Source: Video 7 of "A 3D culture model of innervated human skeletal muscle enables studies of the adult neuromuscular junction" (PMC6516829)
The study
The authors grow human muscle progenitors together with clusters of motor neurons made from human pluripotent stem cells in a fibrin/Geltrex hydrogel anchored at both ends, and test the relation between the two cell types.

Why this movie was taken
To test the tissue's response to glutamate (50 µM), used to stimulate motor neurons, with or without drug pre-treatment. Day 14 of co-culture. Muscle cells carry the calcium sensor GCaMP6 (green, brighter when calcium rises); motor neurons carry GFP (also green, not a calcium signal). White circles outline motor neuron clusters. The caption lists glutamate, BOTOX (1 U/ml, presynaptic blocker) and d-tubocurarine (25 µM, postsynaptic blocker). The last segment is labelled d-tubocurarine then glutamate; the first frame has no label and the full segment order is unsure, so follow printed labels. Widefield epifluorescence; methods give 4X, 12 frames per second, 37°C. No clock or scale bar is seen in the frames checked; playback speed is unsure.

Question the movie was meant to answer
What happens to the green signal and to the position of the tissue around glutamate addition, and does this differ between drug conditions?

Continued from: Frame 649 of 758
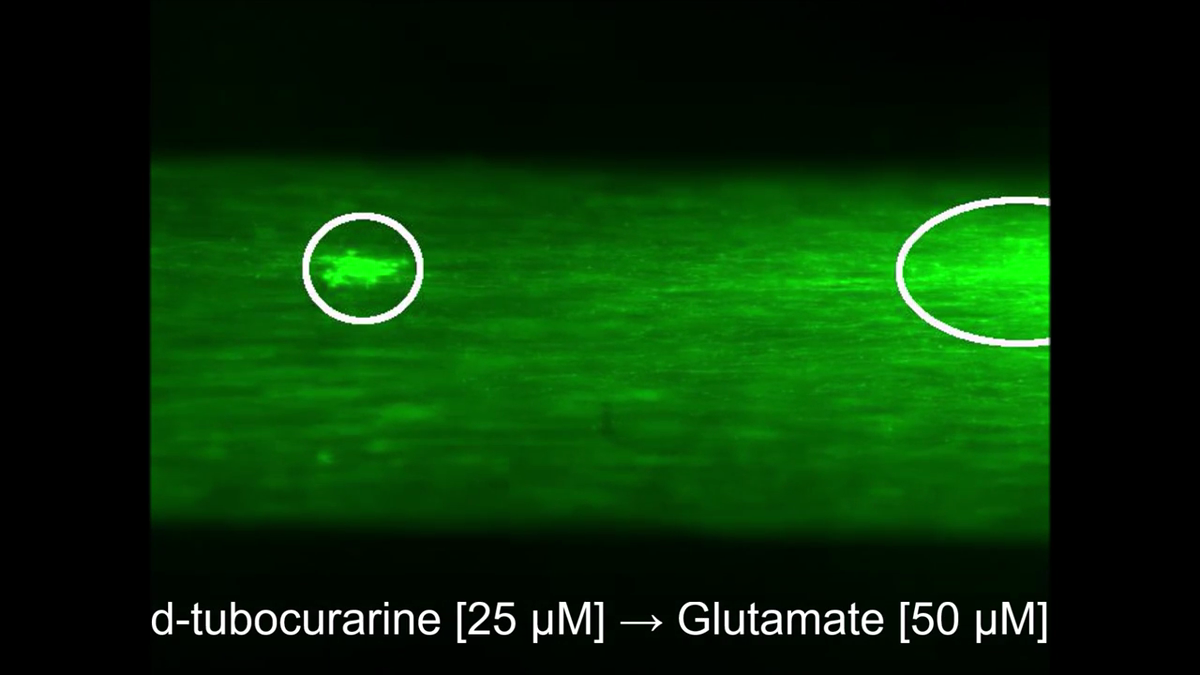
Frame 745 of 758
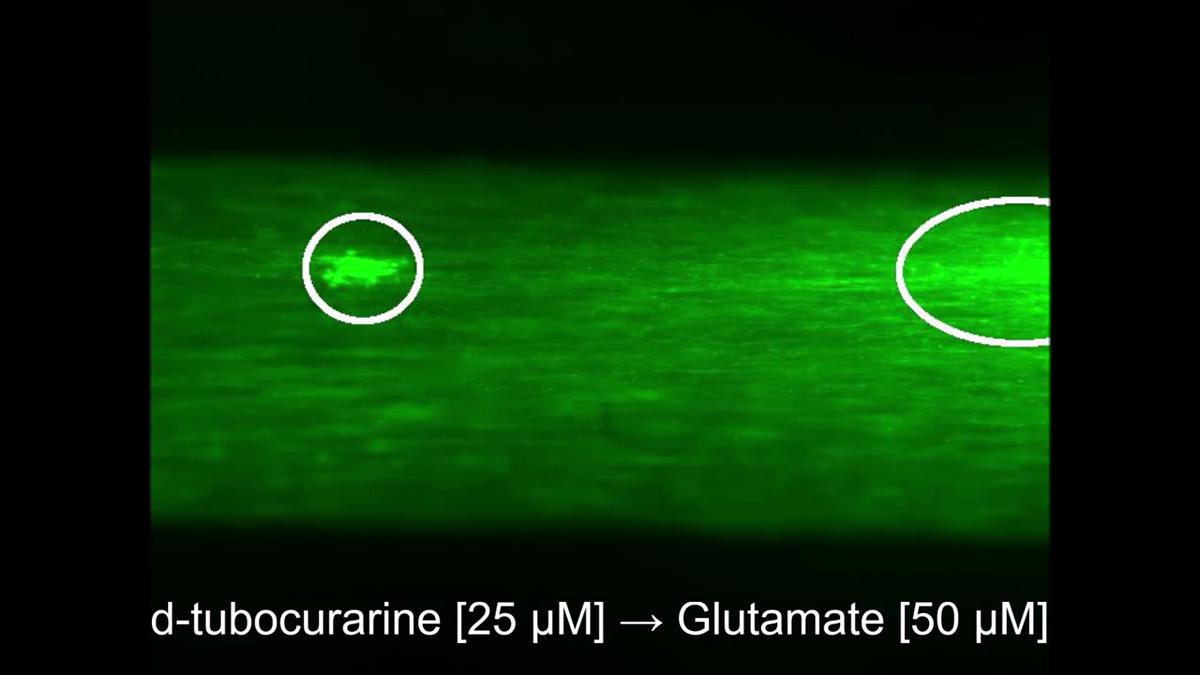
The muscle stays silent and relaxed to the end of this stretch, so the d-tubocurarine block holds without any late breakthrough. The strip has now been followed for about 195 frames after the label, longer than the whole post-label stretch with glutamate alone, yet GCaMP6 in the myotubes stays flat and the clusters, dark mark and tissue edges do not move. Breakthrough was not likely at this dose: 25 µM is well above the concentrations that half-block muscle-type receptors in other work, and part of the block there is non-competitive, so extra acetylcholine would not fully overcome it [PMC6319706]. Whether the neurons fired at all is unknown.

Local activity is sparse. The rounded cell toward the far edge fades gradually and is nearly lost by about frame 735, a neighbouring small cell fires again near frame 680, and a spot between the clusters, toward the larger one, does so near frame 688. Both had fired near frame 595. Recurrence in the same cells, with a fast rise and slow fall, supports calcium transients that need no nicotinic drive.

Both blockers thus match a cholinergic, neuron-driven response. No recovery after washout or direct muscle stimulation is shown, so fatigue or lingering BOTOX remains possible.

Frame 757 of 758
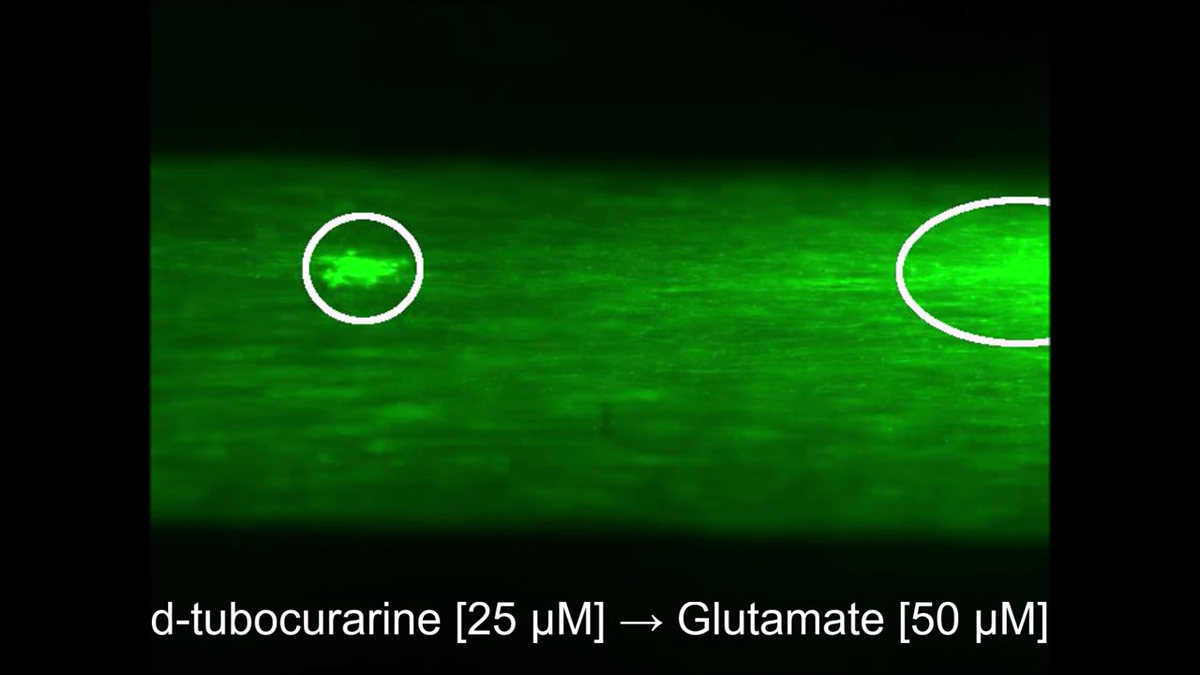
The muscle ends the movie silent and relaxed under d-tubocurarine. GCaMP6 in the myotubes beside the larger neuron cluster varies no more than between neighbouring frames, and both clusters, the dark mark and the tissue edges stay in place. The last dozen frames therefore add no late calcium release or contraction.

Across the recordings, only glutamate alone made calcium surge across the strip and the tissue slide along its fibres. Blocking either acetylcholine release or its receptors was followed by neither, which is best explained by motor neurons driving the muscle through cholinergic synapses. The loss of movement along with calcium also argues that the slide came from active contraction, not a push from adding solution. Isolated cells kept having calcium transients under both blockers, so the sensor still worked and what was lost was the coordinated response.

The movie does not show that the neurons fired under the blockers, since their GFP cannot report activity, or that the muscle could still contract. If this is one tissue tested repeatedly, fatigue or lingering BOTOX remains an alternative.

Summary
This tissue is a strip of aligned human myotubes with embedded motor neuron clusters. It behaves as a working nerve-muscle unit: glutamate probably makes the neurons fire, released acetylcholine opens muscle nicotinic receptors, and the resulting calcium release drives contraction. GCaMP6 reports only the muscle calcium step; the neurons' GFP does not report firing.

In the first recording (frames 1–253), muscle calcium fluctuates slightly before the glutamate label at about frame 69. From about frame 75 calcium surges, and the strip slides toward the larger cluster. GCaMP6 peaks near frame 87 and the slide at about frames 91–95; then calcium is cleared and the tissue relaxes more slowly, so that at frame 147 nearly half the slide remains but much less of the calcium rise. Most recovery is complete by about frame 180–200. Weak local activity follows near frame 229.

Under BOTOX (frames 255–505, label by 311) and d-tubocurarine (frames 507–757, label by 549), the strip neither surges nor moves. Single cells still have brief calcium transients in both. It is probably the same tissue throughout, but the experimental order is unknown.

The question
With glutamate alone, muscle calcium rises across much of the strip and the tissue moves along its fibre axis, then both largely recover (frames 69–200). After BOTOX or d-tubocurarine, strip-wide GCaMP6 stays near baseline and the tissue holds position for about 190 frames or more after the label (frames 311–505 and 549–757). A one-moment blur of the whole field at frame 547 is optical, not a response. The movie therefore answers the descriptive question clearly. It answers the mechanistic one only partly: the pattern strongly supports cholinergic transmission, and in the same paper's muscle-only tissue (Video 3) the strip brightens under the glutamate label no more than the empty background, while acetylcholine fills a strip with signal. But neuronal firing is not measured, each condition appears once, and no washout or direct muscle stimulation excludes fatigue or lingering BOTOX.

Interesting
1. Myotubes near the larger cluster brighten first and stay bright longest, and landmarks nearer that cluster slide at least as far as those near the smaller one (frames 75–147). The visible strip is therefore pulled, not shortened within view; the force probably arises at or beyond the larger cluster, where innervation may be denser. Far-edge fibres brighten little but still move, probably dragged by neighbours. Confidence is moderate, because saturation and overlapping GFP confound intensity. A wider view of the whole strip, with receptors and axon terminals mapped, would test this.

2. The response fades although the label remains. Receptor desensitisation, depolarisation block or transmitter depletion could end it. The fading is clear; its cause is unknown, as is glutamate's persistence. Recording from motor neurons during controlled perfusion, then applying acetylcholine directly, would locate the failing step.

3. Single cells keep having fast-rising, slow-fading calcium transients under both blockers, often repeatedly in the same cell (for example near frames 309, 380 and 421). Under BOTOX they are about as frequent before the label as after it, so they are probably spontaneous and not driven by glutamate. They are much sparser under d-tubocurarine, which could be biological or reflect exposure. Confidence is high that they occur and low about which cells they are. Staining for unfused progenitors and blocking store release would test their origin.

4. Thin, straight streaks run from the larger cluster toward the smaller one and persist under both blockers (frames 335, 525, 757). I treated them as myotube detail, but some may be GFP-filled axons. Confidence is low at this resolution. Neurofilament and myosin staining, or a red neuronal label, would distinguish them.

